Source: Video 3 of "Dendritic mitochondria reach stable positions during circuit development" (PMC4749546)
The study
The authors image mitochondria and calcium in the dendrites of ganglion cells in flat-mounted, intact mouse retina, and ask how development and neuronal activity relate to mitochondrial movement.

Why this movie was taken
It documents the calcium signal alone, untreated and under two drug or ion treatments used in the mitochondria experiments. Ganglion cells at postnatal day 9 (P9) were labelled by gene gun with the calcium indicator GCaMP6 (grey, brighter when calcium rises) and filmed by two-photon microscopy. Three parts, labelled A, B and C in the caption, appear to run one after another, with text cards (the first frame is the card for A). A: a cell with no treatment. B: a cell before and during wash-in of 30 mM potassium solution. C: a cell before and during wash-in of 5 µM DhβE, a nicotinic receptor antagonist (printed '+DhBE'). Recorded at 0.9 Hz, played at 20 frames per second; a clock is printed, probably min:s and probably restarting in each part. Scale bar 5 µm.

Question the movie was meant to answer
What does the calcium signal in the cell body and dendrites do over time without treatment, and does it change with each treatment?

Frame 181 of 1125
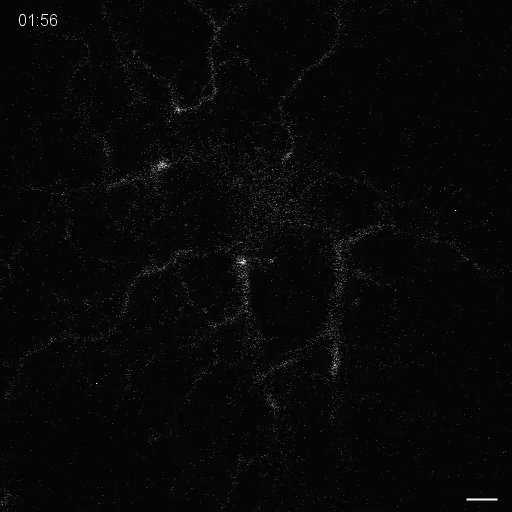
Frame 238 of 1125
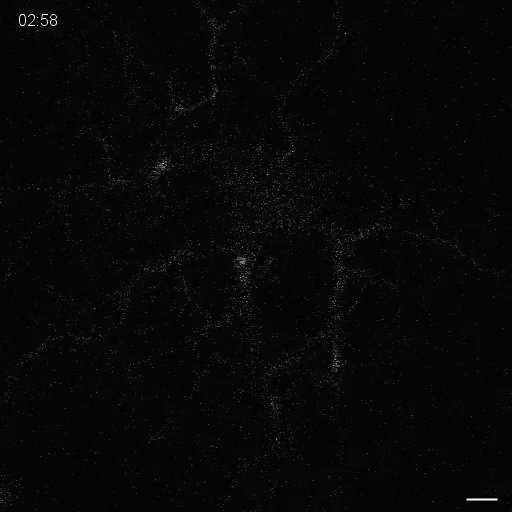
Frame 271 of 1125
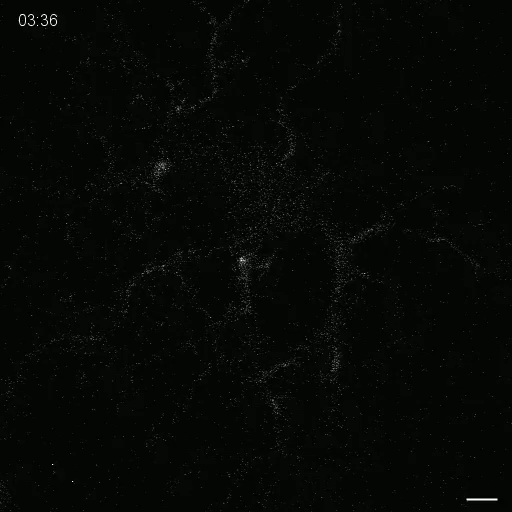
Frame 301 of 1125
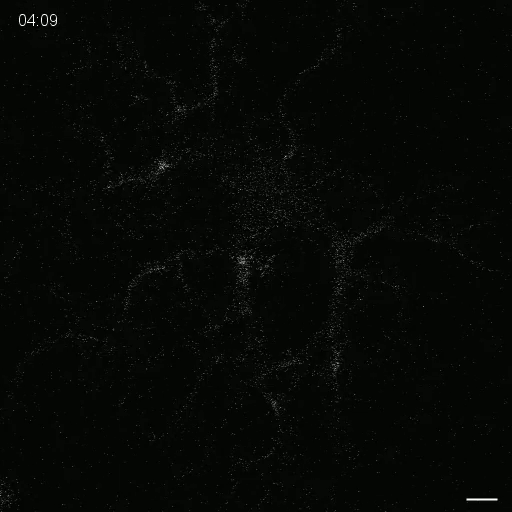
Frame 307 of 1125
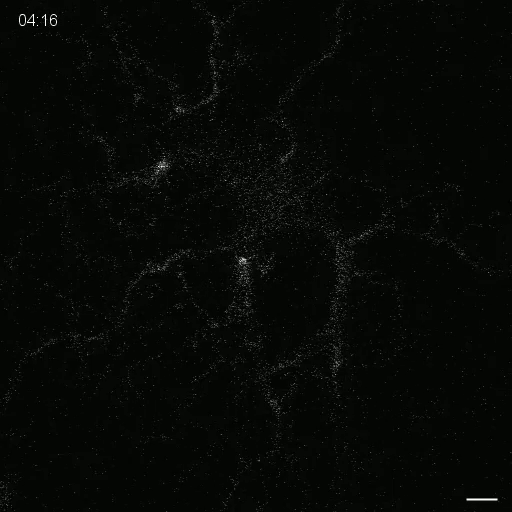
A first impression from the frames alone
A small side process seems to appear next to a dendrite during the recording and to persist. At 0:01, 0:23, 0:58, 1:34 and 1:36 the dendrite beside this bright spot has no neighbour. At 1:56 a small dot lies roughly 4-5 µm to its side, and it is still there at 2:09 and 2:45. From about 3:20 it looks like a short hooked or widened process, and it can still be seen at 5:07, when the cell is at rest. The earlier notes miss it. Frames at rest before and after can be compared, so a passing calcium transient does not explain it. It could be a new dendritic filopodium or twig; P9 ganglion cells are still remodelling their dendrites, and in other work filopodia form within minutes. It appears around the second burst group (1:38 and 1:54), so a link to activity is possible, but one event cannot show one. Slow focal drift uncovering an existing twig, or a process of another labelled cell, is the main alternative.

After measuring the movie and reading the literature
New speck by dendrite is probably not dendrite
In one cell, a cluster of bright dots appears beside a nerve-cell branch during the recording, but it hardly flashes when the rest of the cell does, so it is probably not a newly grown twig of that cell; what it is remains untested.

What cannot be tested comes first: there is no marker, second emission channel or z-stack, so the object's cell type, light source and depth are unknown. It is one object in one of three cells.

The observation holds. Resting averages show nothing beside the dendrite for the first minute, then a dot with a faint arc from about 73 s, a dip near 95 s, and later three or four bright dots. Resting light rises from 6.8 to 22.0 while the surrounding ring goes from 6.7 to 7.8. That change, +15.3, exceeds all 93 patches sampled elsewhere, whose maximum is 5.0. It begins about 40 s earlier than the reader said and before the second burst group, so that group did not start it.

The proposed identity, a new dendritic twig, fails the test available. The indicator fills this cell and its arbor brightens in each burst. Using one method for all, with spill-over removed, 80 of 82 patches give a dF/F of at least 0.6, with a median of 3.9. The object gives 0.04 over seven bursts. The two low patches are another isolated dot and one touching the object. No continuous neck is visible in this plane, and the dots rearrange.

Some measurements go the other way. Single events are noisy: the object's largest was 0.51, at 116 s when it was still dim, so a saturated or sealed-off twig is unlikely rather than excluded. A two-sample window leaves a small positive residual in six of seven bursts, dF/F about 0.10. The spill-over factor rests on three events. Tissue drifts up to 2.4 px, with loss of sharpness on the right, and may explain part of the gradual rise. It explains the dip and the changing dots less well, and the shift at onset was only about 0.3 px. Even drift alone would leave a silent object.

I therefore hold at about 0.9 that this is not a normally responsive process of the cell, and at only about 0.45 that it is granular material in another cell, perhaps a phagocyte. Other weak dots exist in part A and, less clearly, part B; part C and Video 2 offer no repeat.

The nearest opened paper reports autofluorescent microglial granules blunting GCaMP6s signals in adult brain; another says such light is less of a problem in neonates. The source paper does not mention the object in the passages read or in Figures 2-4, both Figure 4 supplements and the response image.

The finding is modest: in calcium-indicator movies, check that a new bright structure responds before calling it growth.

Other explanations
1. New responsive twig or filopodium of this cell. For: right age and place, absent in early bursts. Against: response far below 80 of 82 patches, no neck seen, several dots. About 0.05.
2. Twig of this cell with saturated indicator or sealed off (blebbing). For: would be bright and flat. When the object was first dim the evidence is mixed: -0.26 at 100 s but 0.51 at 116 s, so saturation is not excluded. About 0.1.
3. Focal or tissue drift uncovering a static silent object. For: drift up to 2.4 px, right-hand sharpness 0.364 to 0.239, gradual later rise. Against: about 0.3 px shift at onset, dip and return, changing dots. No z-stack, so not excluded. About 0.2 as sole cause; it would still not be a responsive twig.
4. Müller glial or another labelled cell's process. Müller processes are motile at this age. Granular form argues against. About 0.12.
5. Gold particle (1.6 µm). Poor for a changing cluster. About 0.03.
6. Noise or splice: excluded, persists over about 115 samples and far exceeds all 93 patches. Remainder, other: about 0.05.

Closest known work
Nearest: PMC8973892 (opened): autofluorescent granules in mouse microglia reduce the GCaMP6s signal in live brain slices under two-photon. Same: bright granules that do not report calcium. Differs: adult brain, GCaMP in the microglia, restricted granule movement inside somata. Left as new: one calcium-silent cluster appearing beside a P9 ganglion cell dendrite within minutes, identity unknown.
PMC10624656 (opened): lipofuscin-like autofluorescence in microglia of young mouse brain, less problematic in neonates; counts against lipofuscin at P9.
PMC8806189 (opened): motile Müller glial processes in mouse retina in the second postnatal week, unaffected by drugs that change waves.
PMC2988773 (opened): zebrafish ganglion cell dendrites extend and retract over minutes; nearest to the first reader's idea, which the silence here does not fit.
PMC12715010 (not opened; abstract): microglia remove living ganglion cells in embryonic retina; a lead only.

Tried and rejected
Existing twig lit by calcium: absent in three early bursts. Start triggered by the second burst group: onset precedes it. Whole-field refocus at onset: not supported. Hand-picked twig controls: 7 of 8 gave 2.8-5.7 and one very faint one 1.05; replaced by the automatic 82-patch control. Null at rest: the same statistic in 49 rest frames has mean 0.27, SD 2.14, so single events are noisy and only the 7-event mean is used. Correction to my first report: the a check percentiles are 5th 0.70, 25th 1.74, median 2.73 (I gave 1.74 as the median), and (147,259), set aside at an uncorrected 0.56, is 0.11 once spill-over is removed. The part B pair gives late/early ratios 0.41 and 0.87 in a fixed window, which underestimates because the pair moves, at least partly with tissue; their peak is 21.1 to 22.3. One other part B peak (278,408) is also low at 0.38. Part C: lowest of 85 ratios 0.63, median only 1.15, so no test. Dot (294,153) wanders about 8 px at most (301,158 to 293,154); it is dim, so its motion is weak support.

